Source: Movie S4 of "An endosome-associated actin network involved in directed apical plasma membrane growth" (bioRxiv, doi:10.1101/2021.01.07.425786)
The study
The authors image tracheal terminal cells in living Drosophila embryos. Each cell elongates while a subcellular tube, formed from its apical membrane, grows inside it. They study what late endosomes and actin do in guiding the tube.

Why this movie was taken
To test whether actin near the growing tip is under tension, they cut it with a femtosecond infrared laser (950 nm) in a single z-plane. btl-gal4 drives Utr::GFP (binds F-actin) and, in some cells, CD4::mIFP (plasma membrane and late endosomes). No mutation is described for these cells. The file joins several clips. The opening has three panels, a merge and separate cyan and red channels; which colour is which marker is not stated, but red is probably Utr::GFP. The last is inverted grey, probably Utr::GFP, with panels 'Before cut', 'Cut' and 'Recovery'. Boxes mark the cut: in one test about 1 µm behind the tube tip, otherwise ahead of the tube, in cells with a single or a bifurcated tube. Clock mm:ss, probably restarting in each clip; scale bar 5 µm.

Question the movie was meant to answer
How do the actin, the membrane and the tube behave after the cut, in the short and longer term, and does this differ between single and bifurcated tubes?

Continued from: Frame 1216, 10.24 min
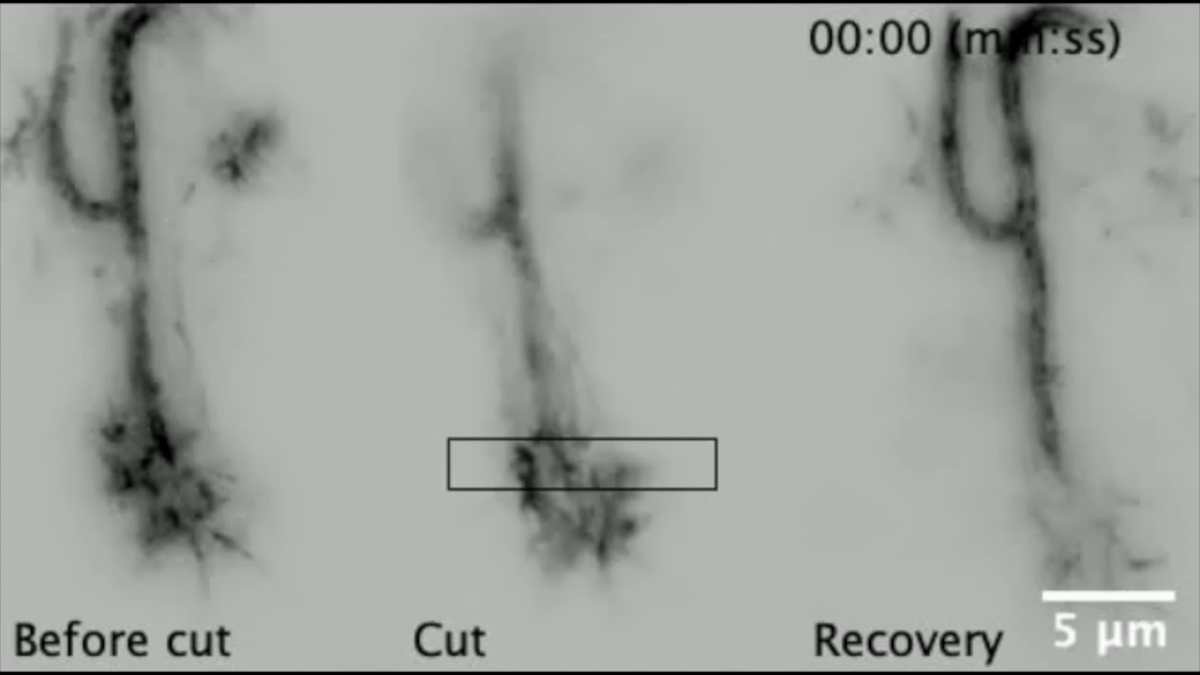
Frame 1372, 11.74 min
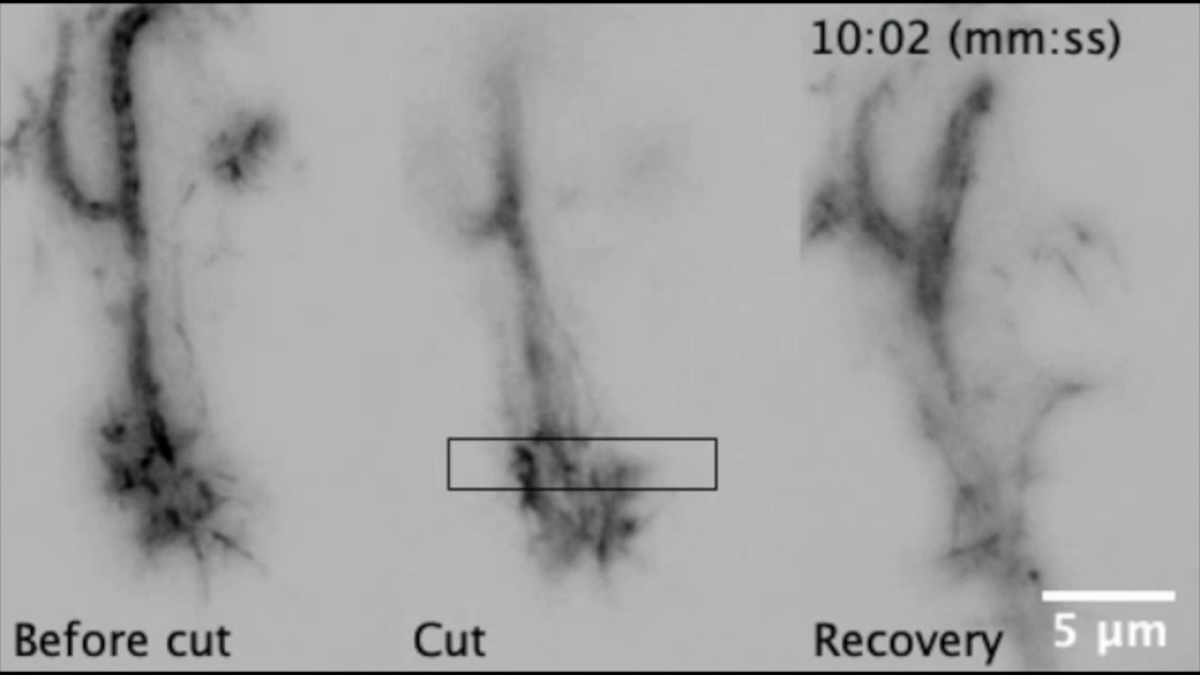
Both arms of the forked tube shorten toward the fork, so the forward branch fails to follow the recovering tip. The returning branch changes first: F-actin thickens into a swelling near its end by 1:55, and the swelling slides about 3 µm toward the fork by 5:47, leaving a thin tail. The forward branch reaches about 8 to 9 µm beyond the fork until 4 min, draws in slowly to about 7 µm by 5:24, then its dense part shortens abruptly to about 3 to 4 µm by 6:57. The fork's U opens into a V and F-actin concentrates there, then fades by 10:02, leaving a broad stem with a thin taper and a faint returning arm.

Withdrawal this late and over minutes is not elastic recoil; it probably reflects lost anchorage or cytoskeletal collapse, perhaps with actomyosin contraction packing membrane into a shorter, wider tube. Loss of coat or focus could exaggerate it.

The cell itself does not retract: flank and front F-actin reassemble, and protrusions appear on both sides, one beside the returning arm. Unlike the single tube, this one does not follow the tip, so rebuilt tip actin alone seems insufficient. The returning branch shortens too, so it is not simply winning tube membrane from the forward one.

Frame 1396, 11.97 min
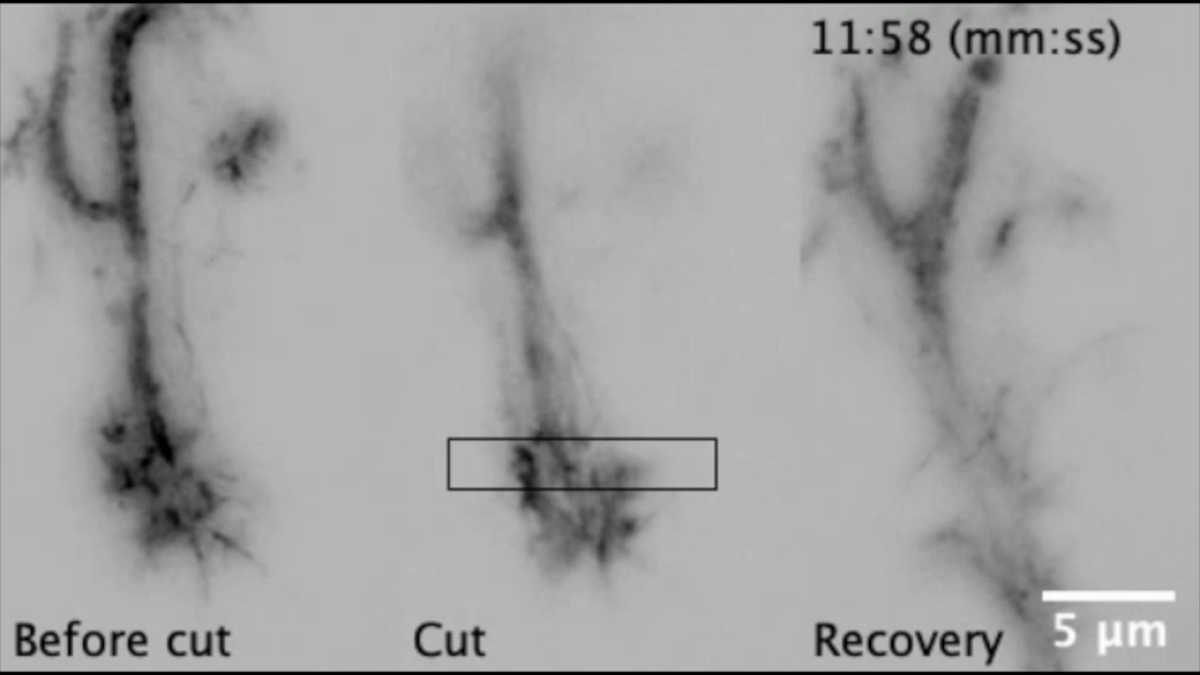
The forked tube still does not follow the recovering tip: its forward branch remains a stem about 3 to 4 µm long ending in a thin taper. Most of the withdrawal was therefore over by 10:02, and the small shift of fork and stem toward the cell body by 11:58 is partly movement of the whole field.

F-actin gathers again in the stem just beyond the fork from 10:48 to 11:35, then evens out, so its earlier fading was not a lasting loss. Repeated actomyosin contraction or coat remodelling at the junction could produce this, but focus changes would look similar.

Meanwhile the cell keeps rebuilding its front. Crossing F-actin filaments fill the space ahead of the tube, while the side protrusion thins and fades, probably as protrusive activity shifts elsewhere. At 10:48 the taper merges with faint strands reaching the front, so some physical link may persist without guiding growth. The returning branch stays in place, showing no obvious growth at the forward branch's expense.

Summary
A tracheal terminal cell elongates at its tip while an apical-membrane tube with an F-actin coat grows inside it. From other work, actin and late endosomes lie ahead of the tube (PMC7661041, PMC7429744) and are thought to link it to the tip.

In the first cell (0–2.25 min), the cut was aimed at the tube tip. A CD4::mIFP-lined sphere, probably ballooned apical membrane, appeared by 13 s, swelled to about 2.4 µm, then shrank and gained a thick actin shell by 2:04, without visible regrowth.

In the second cell (3.12–6.78 min), the cut removed F-actin ahead of a single tube. The severed parts separated only slightly, flank actin began returning within about 10 s, and during recovery the tip led by 3 min, with the tube following by 6 min.

In the third cell (7.64–11.97 min), the tube was already forked. The cut edges parted slightly. Over the next minutes of recovery both arms shortened toward the fork: the returning branch from about 2 min, then the forward branch from about 8–9 to 3–4 µm, mostly between 5:24 and 6:57. The tip rebuilt its actin, yet the forward branch had not regrown by 11:58.

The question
Partly. Both cells cut in front showed a small opening, about 0.2 µm within 4 s in one and roughly 0.3 µm on each side within 10 s in the other (4.61, 9.06 min). This suggests modest rather than strong tension, although a single-plane cut may spare links and bleaching widens the gap. These two values are too close to say whether a forked tube recoils more. F-actin reassembled in both cells. Later, the single tube followed its tip (6.46 min), whereas the forked tube's forward branch appeared to collapse (11.74–11.97 min). Front actin may therefore steer or anchor more than it pulls, and recovery can differ with tube state. However, one cell per condition, no matched uncut forked control, unstated delays, and field and focus shifts prevent a firm comparison. Membrane was visible only in the first cell, where the tube itself was injured (1.50–2.02 min).

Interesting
1. The injured tube end ballooned within about 15 to 30 s, then gained an actin shell while narrowing to about 1.7 µm (1.50–2.02 min). Cortical actin may resist luminal pressure and reseal apical membrane. Moderately sure; a vacuole is possible. Test with an apical membrane marker, a luminal dye and formin or myosin inhibition.

2. The returning branch, probably outside the cut, shortened before the forward one: its swelling slid toward the fork, whose U opened into a V as F-actin gathered there (11.74 min). A collapse shared by the whole fork, perhaps through actomyosin, fits better than one branch taking membrane from the other. Low to moderate confidence, since coat loss or focus could mimic shortening. Test with volumetric imaging of apical membrane and myosin, plus uncut forked controls.

3. Before the cut the returning branch kept its actin coat and U-turn while far from the main front (7.64 min). An uncut control cell from the same study forms a side branch with a CD4::mIFP punctum near its end, so each branch may have its own leading endosome. Fairly sure that forks can arise without a cut, unsure of this one's origin. Test by tracing how forks arise with late-endosome markers, then cutting each branch separately.

